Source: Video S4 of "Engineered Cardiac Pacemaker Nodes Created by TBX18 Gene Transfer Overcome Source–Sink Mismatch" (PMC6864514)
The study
The authors transduce neonatal rat ventricular myocytes (NRVMs) with adenovirus carrying TBX18 (with a ZsGreen reporter) or GFP (control), form spheroids of about 1000 cells, and test their electrical activity alone or with untransduced NRVMs.

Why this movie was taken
To follow calcium as a surrogate for the spontaneous electrical activity of individual myocytes. It is believed to show a TBX18 spheroid on which a monolayer of fresh, untransduced NRVMs was seeded on day 7, filmed on day 9. The single greyscale channel is the calcium dye Rhod-2 AM (brighter when calcium rises). Numbers 1–6 mark regions of interest chosen for calcium traces. Recording was at 67 frames per second; playback speed is not stated, no clock is printed, and many frames are duplicates. The scale bar is probably 100 µm, as in the matching figure.

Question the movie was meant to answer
How does calcium change over time in the different marked regions, and how do their timings compare?

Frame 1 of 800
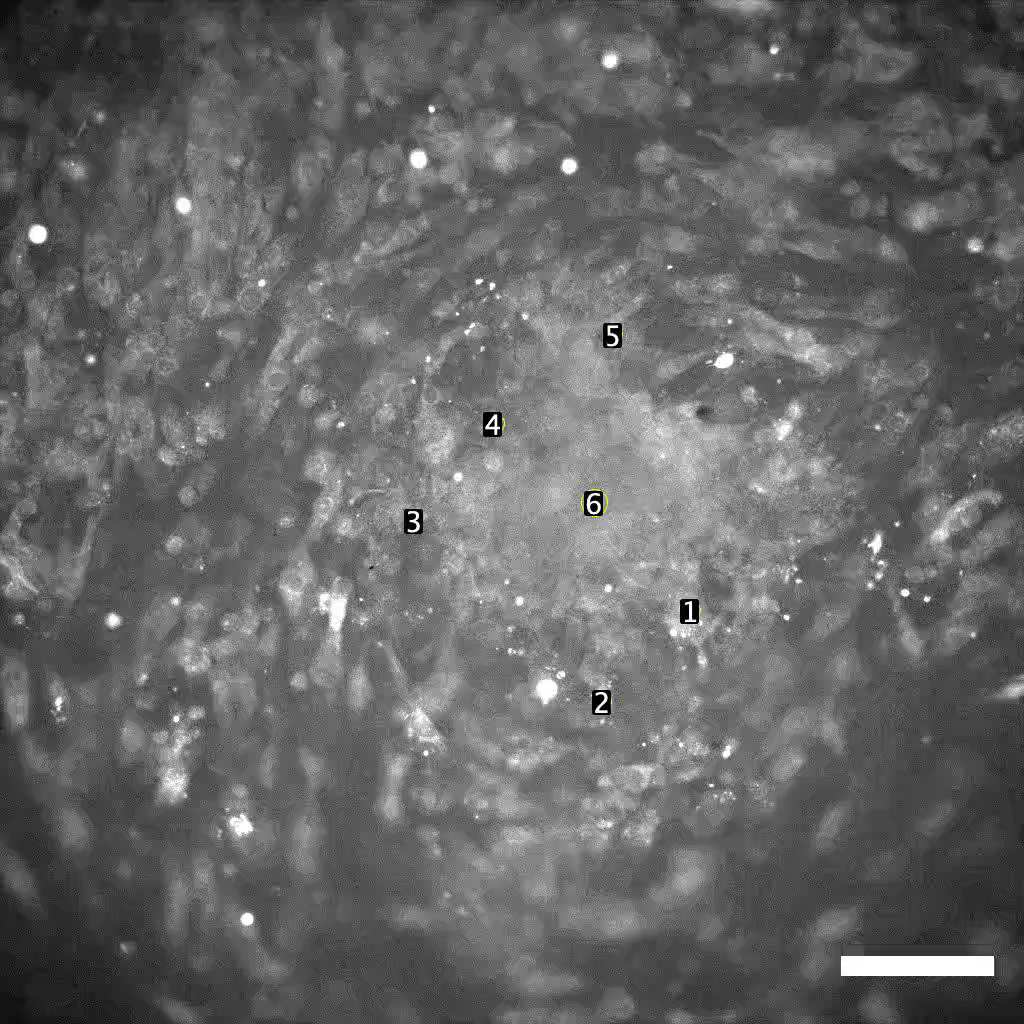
The tissue is a mound of neonatal rat ventricular myocytes, probably the TBX18 spheroid, embedded in a sheet of untransduced myocytes seeded over it two days earlier. The spheroid forms the hazy central rise, where Rhod-2 light from stacked cells overlaps, and elongated monolayer cells curve around it. Region 6 lies near its centre; regions 1–5 lie around it, toward the surrounding cells.

In a working myocyte, depolarisation opens L-type calcium channels, the entering calcium triggers release from the sarcoplasmic reticulum through ryanodine receptors, and SERCA and the sodium–calcium exchanger then clear it. Each action potential therefore gives one Rhod-2 transient. In other work, TBX18 pushes ventricular myocytes toward a sinoatrial-like state that fires spontaneously, and gap junctions can pass that excitation to neighbours. The test is whether the regions fire together, in sequence or independently, and whether the centre leads.

The tissue is probably at rest between beats: Rhod-2 is moderate across the mound and sheet, and no region stands out as a coherent active patch. One frame cannot prove this, because resting brightness also depends on dye loading and thickness. The intensely bright round bodies are probably dead or overloaded cells, not firing myocytes.

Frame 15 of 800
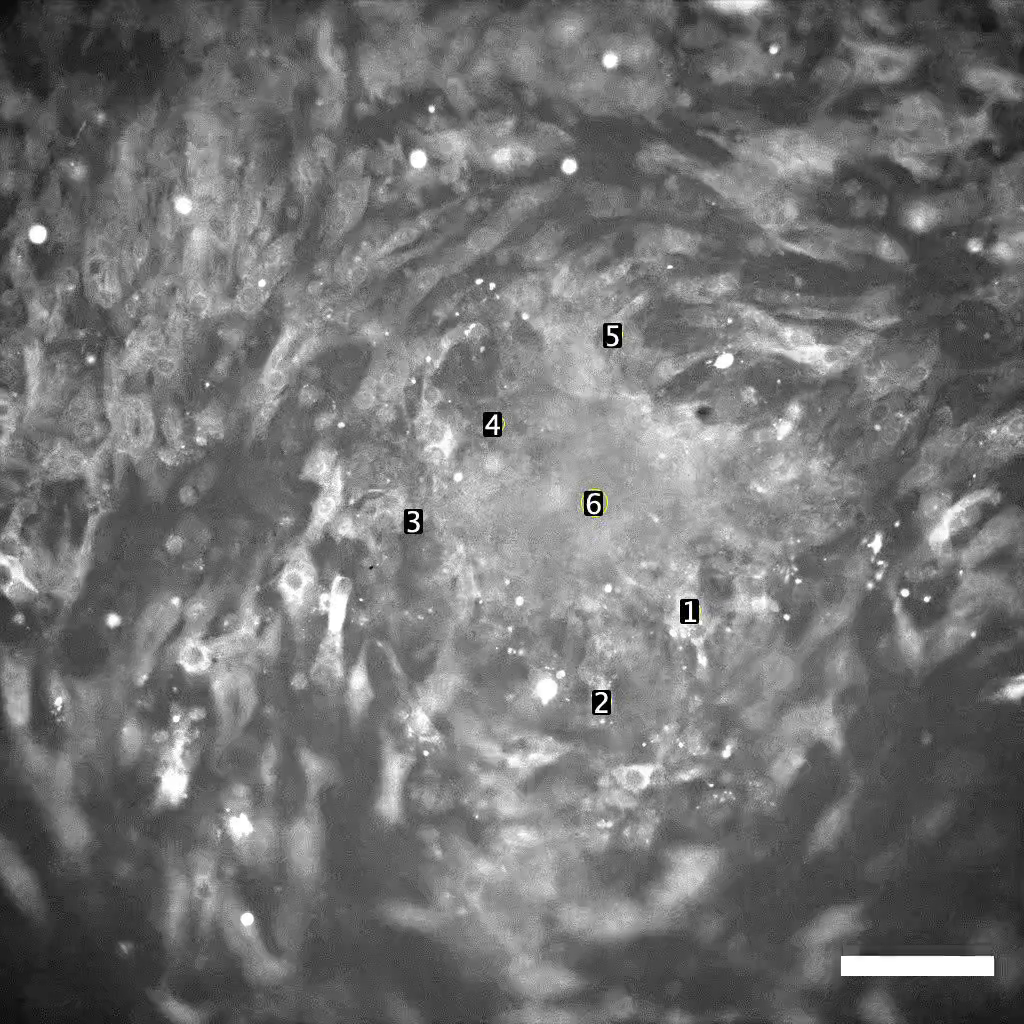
The coupled sheet has just fired its first beat in this recording. Rhod-2 stays flat through frame 13, supporting the earlier reading of diastole, then by frame 15 reaches most of its peak in myocytes on every side of the spheroid. Such a sudden, widespread rise fits an action potential spreading through gap junctions and triggering sarcoplasmic reticulum release in each cell, rather than a slow calcium wave creeping between cells. There is a faint order: cells beyond region 3 are already at about 90% of their peak, while the core at region 6 and the sheet beyond region 1 are nearer 70%. One frame is too little to name a leader.

The core takes part. Its Rhod-2 rises by about 10% of its resting light, like regions 2 and 4 (8–9%), and less than regions 1, 3 and 5 (13–15%) or the outer sheet (near 20%). Haze from stacked cells probably raises the core's resting light and so shrinks the relative change.

Several myocytes beside the spheroid show bright cytoplasm, and many nuclei in the sheet rise less than the cytoplasm around them, as expected if calcium is released in the cytosol and reaches the nucleus later through pores. The brightest round bodies saturate the image, so whether they respond cannot be judged.

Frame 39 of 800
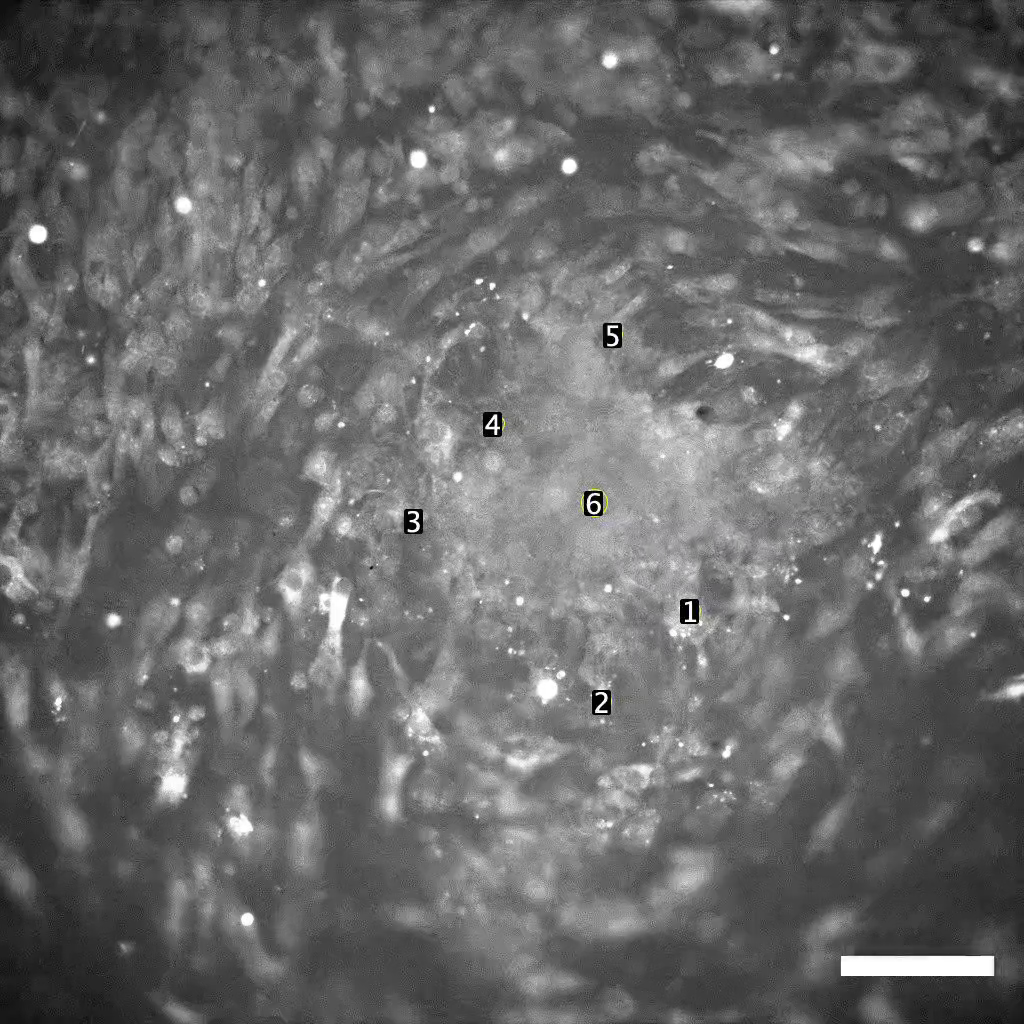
The myocytes are now relaxing from that beat, as they clear calcium from the cytosol. Rhod-2 reached its peak by frame 17 in the marked regions and about frame 21 in the outer sheet, but fades gradually through frame 39. This asymmetry fits quick release through ryanodine receptors followed by slower removal, mostly by SERCA back into the sarcoplasmic reticulum and partly by sodium–calcium exchange out of the cell.

Recovery is not uniform. Regions 1, 2, 4 and 6, on and beside the spheroid, lose half of their rise about 12 file frames after the upstroke; regions 3 and 5 take about 14–15, and the outer sheet 16–18. The core therefore has a clear transient, and a briefer one than the sheet. Its cells may have shorter action potentials or faster calcium removal, as a sinoatrial-like change could give, but the tissue's three-dimensional packing could also matter.

In the sheet, cytoplasm dims first and many nuclei now stand out as pale discs. This supports the suggestion that nuclear calcium lags; in rat ventricular myocytes it rises mainly by diffusion through nuclear pores, limited by SERCA on the nuclear envelope [PMC6373492]. No second beat follows.

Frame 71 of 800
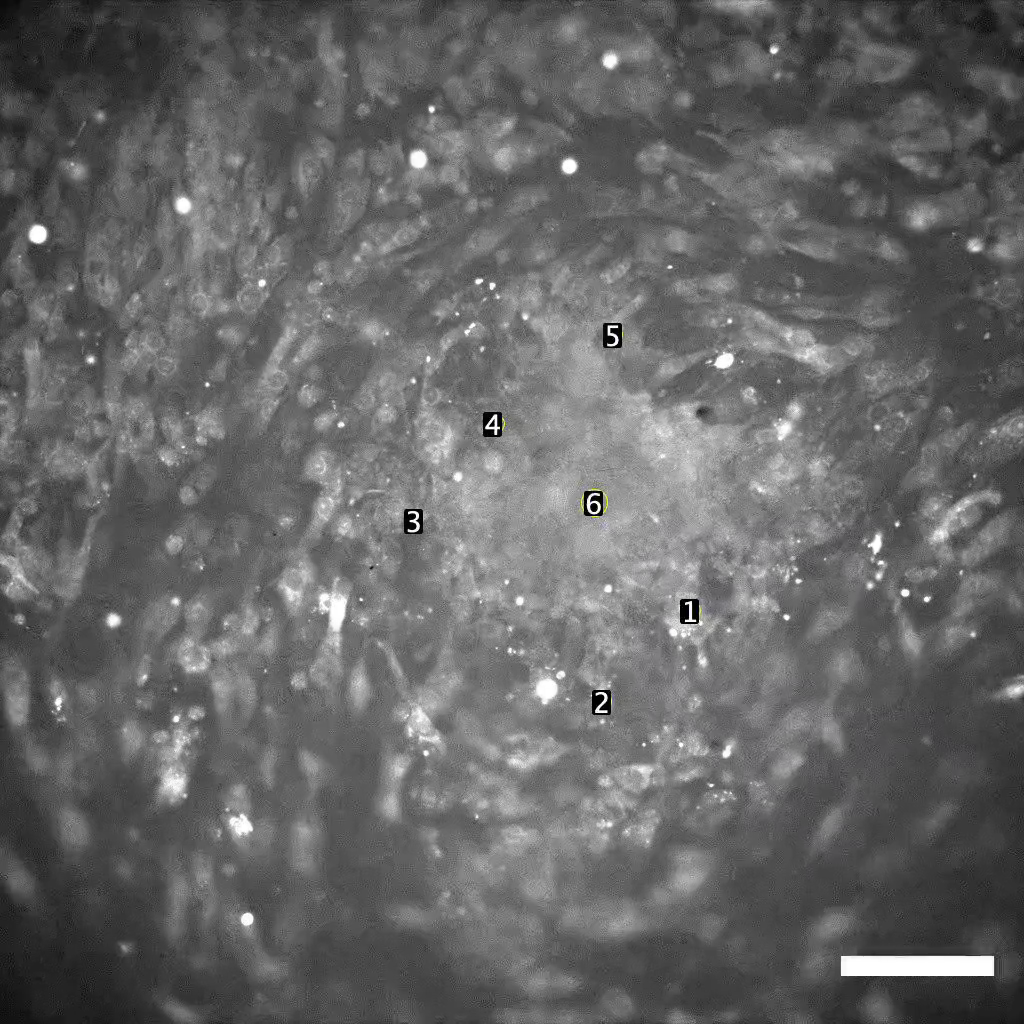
The sheet has returned to diastole. Its myocytes finish clearing the calcium from the first beat, with Rhod-2 fading mostly by about frame 55–60 and then levelling off through frame 71. A fast early fall that slows fits SERCA and sodium–calcium exchange working at a lower rate as cytosolic calcium nears rest.

The nuclei that looked like pale discs have also dimmed, and many cells to the upper left of the spheroid now show a thin bright rim around the nucleus. This fits nuclear calcium draining after cytosolic calcium. The rim is probably dye held in perinuclear mitochondria or membranes, since Rhod-2 AM is known to accumulate in mitochondria, so it need not mean active calcium release.

No region brightens early, and no second beat or local wave interrupts the pause. A pacemaker could be depolarising slowly now without a visible calcium rise, so the quiet core around region 6 neither supports nor excludes it as the leader.

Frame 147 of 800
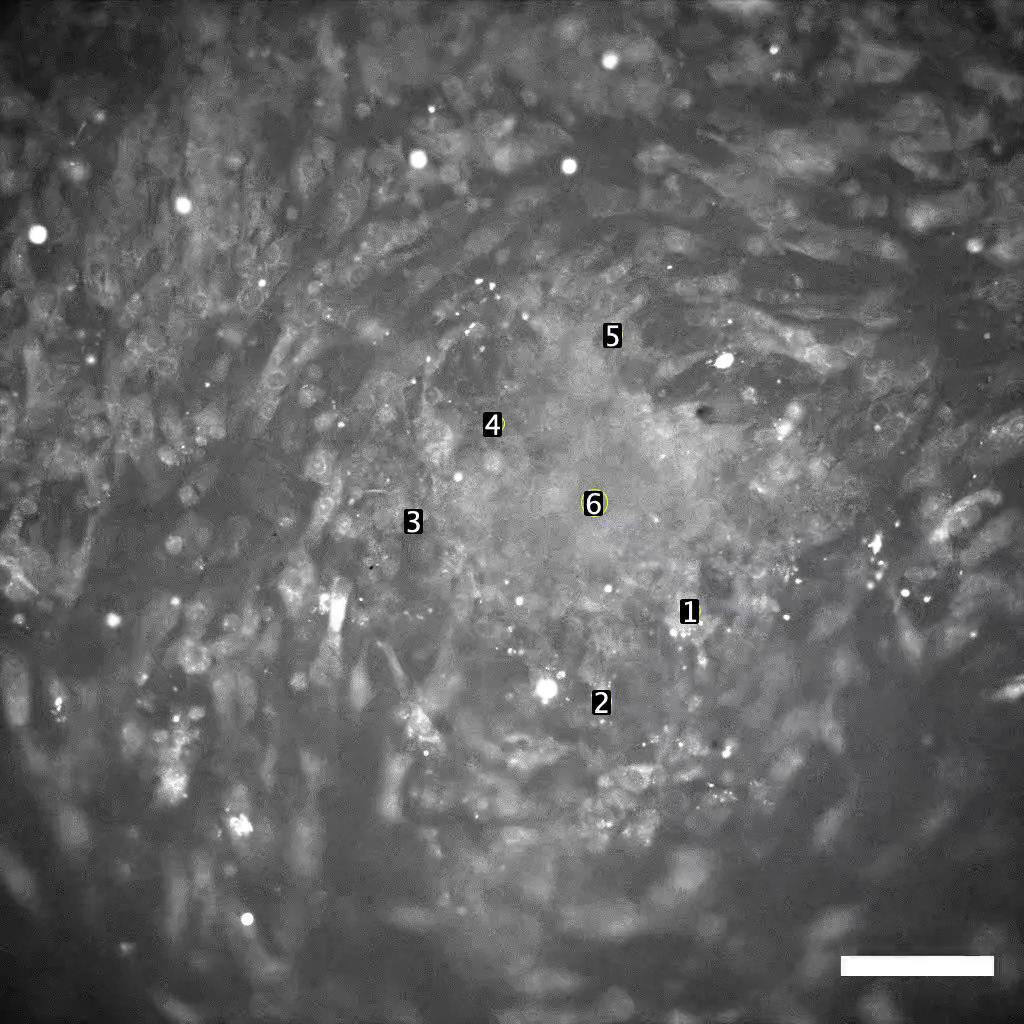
The myocytes stay in diastole throughout this interval. Rhod-2 remains near its resting level around the spheroid and in the core, and the small differences between frames are no larger than the flicker. The first transient took about 40 frames to rise and fall, so another sheet-wide beat of similar length would probably have been seen; a brief local release could be missed.

The pause since the beat near frame 15 now far outlasts calcium clearance, so removing calcium is probably not what sets the rhythm. More likely, the sheet is waiting for its trigger cells to depolarise to threshold. In sinoatrial cells, the HCN "funny" current and sodium–calcium exchange driven by local calcium release do this. TBX18 cells may work similarly, while coupled ventricular myocytes, held negative by the inward-rectifier potassium current, draw current away and can slow them.

No marked region fires alone, so the quiet shows neither an independent local rhythm nor which region leads.

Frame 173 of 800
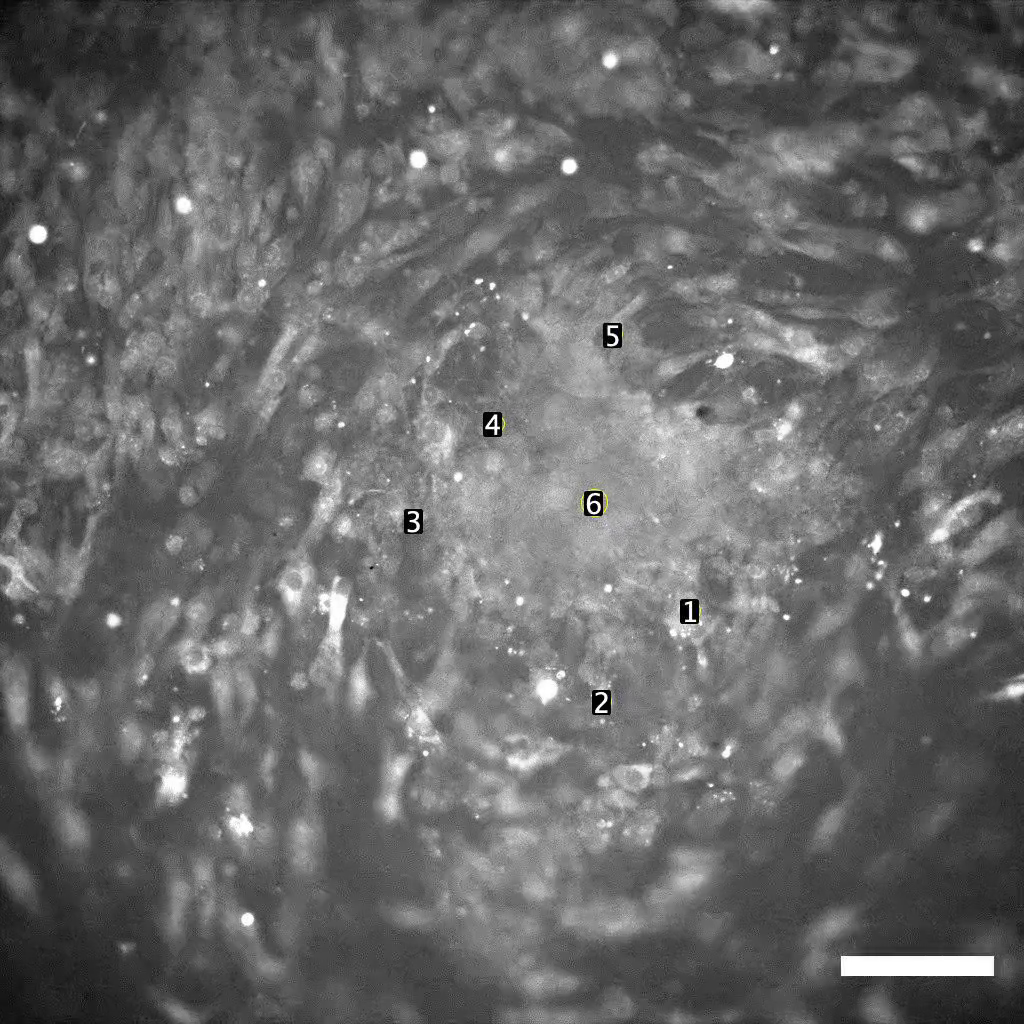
The coupled sheet fires its second beat, and this time the spread is caught in progress. Rhod-2 is at rest at frame 147. At frame 149 it has reached about 80% of its peak in the sheet beyond regions 3 and 4, 85% at region 4, 79% at region 2, 63–64% at regions 3 and 5, but only 44% at region 1, 33% at the core (region 6) and 29% in the sheet beyond region 1. By frame 151 all are near peak. Sequential camera readout biases cells at different heights in the image, but the lag also holds among cells read at the same moment. Excitation therefore probably arrives from the sheet on the side of regions 3 and 4 and reaches region 1 last, by less than about one or two file frames.

This speaks against the spheroid core as the leader of this beat. Untransduced neonatal myocytes can beat spontaneously, so a trigger in the sheet is plausible.

The long pause, roughly 135 file frames between upstrokes, supports the idea that the tissue was waiting for a trigger to reach threshold. The peak rise is about 10% smaller than in the first beat. Rhod-2 then fades and is still a little above rest at frame 173, with the spheroid again recovering ahead of the outer sheet.

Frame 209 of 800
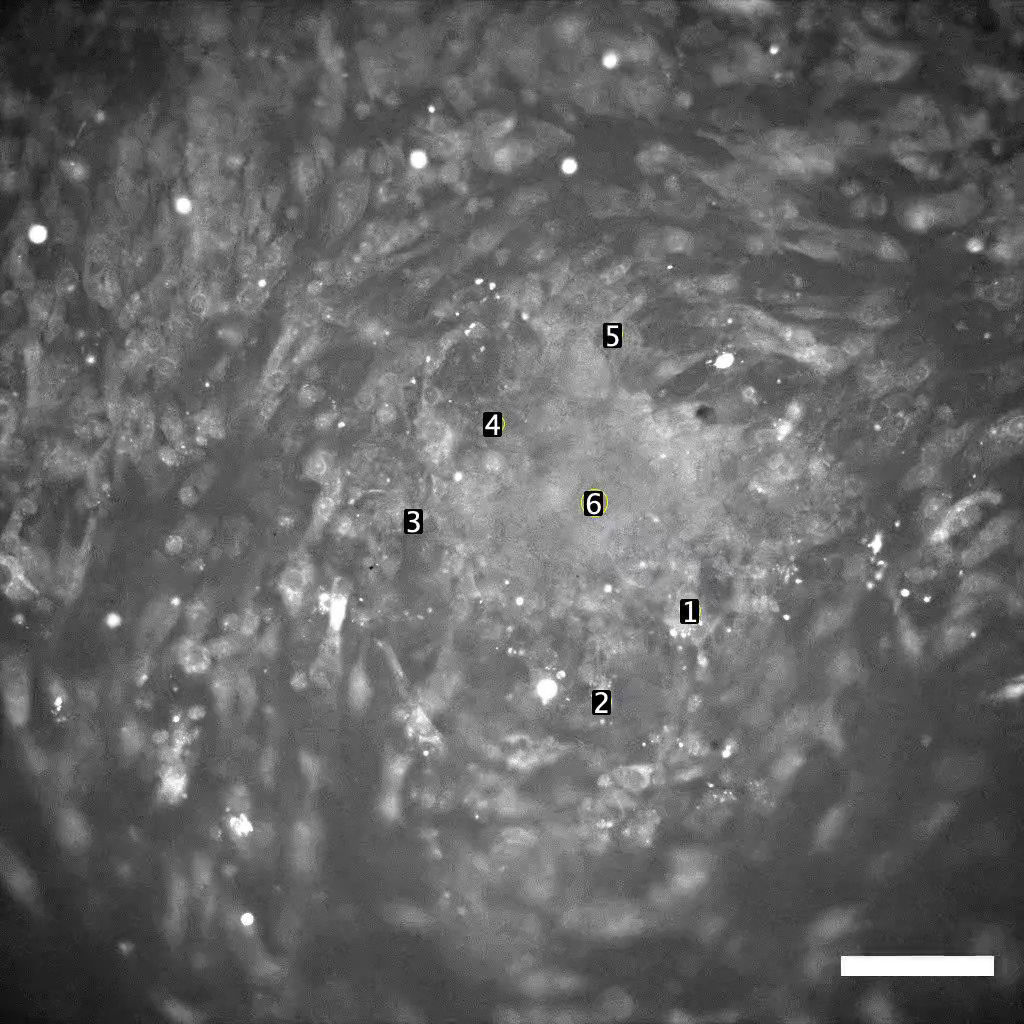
The myocytes have cleared the calcium from the second beat, and the sheet is back in diastole. Rhod-2 falls most before about frame 191 and changes little afterwards, so this recovery takes roughly as long as the first, about 40 file frames from upstroke to near rest. Since the transient was about 10% smaller, SERCA and sodium–calcium exchange cleared a similar or slightly smaller load in a similar time.

The spheroid reached rest ahead of the sheet: regions 1, 2, 4 and 6 had lost about four-fifths of their rise by frame 168, while the outer sheet reached that point nearer frame 175. What remains over the core is steady light from stacked cells rather than a prolonged transient.

Thin perinuclear rims reappear in the sheet beyond regions 3 and 4 as the cytosol empties, as they did after the first beat. No marked region fires again.

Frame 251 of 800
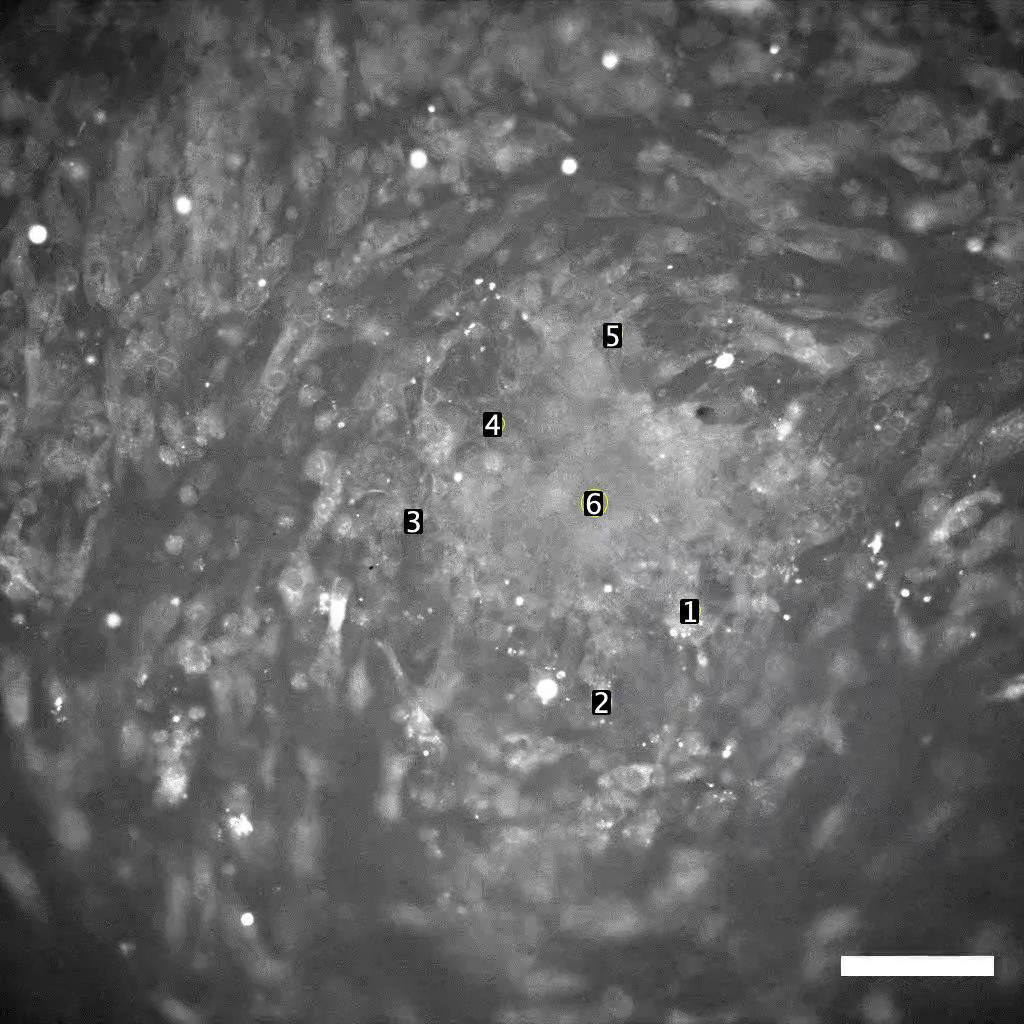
The myocytes remain in diastole until the end of this interval, and a third beat is just beginning in its last frame. Rhod-2 stays at its resting level in the sheet and around regions 1–6 through frame 249. At frame 251 it starts to rise in the outermost sheet, reaching about a quarter of its peak along the edge beyond regions 4 and 5, and more on the side of regions 3 and 4 (about 40%) than on the side of region 1 (almost none). The camera reads its image line by line and reaches these edges last, so they alone show a rise that began during the exposure; the difference along the same edge, however, suggests that excitation again comes from the side of regions 3 and 4.

The second gap is therefore only about 104 file frames, against about 135 before. Perinuclear rims in the sheet beyond regions 3 and 4 persist to the end of the pause, which favours the earlier guess of dye held in mitochondria or membranes over ongoing calcium release.

The trigger cells were probably drifting toward threshold during the pause, a voltage change that this dye need not report. No slow calcium rise precedes the beat.

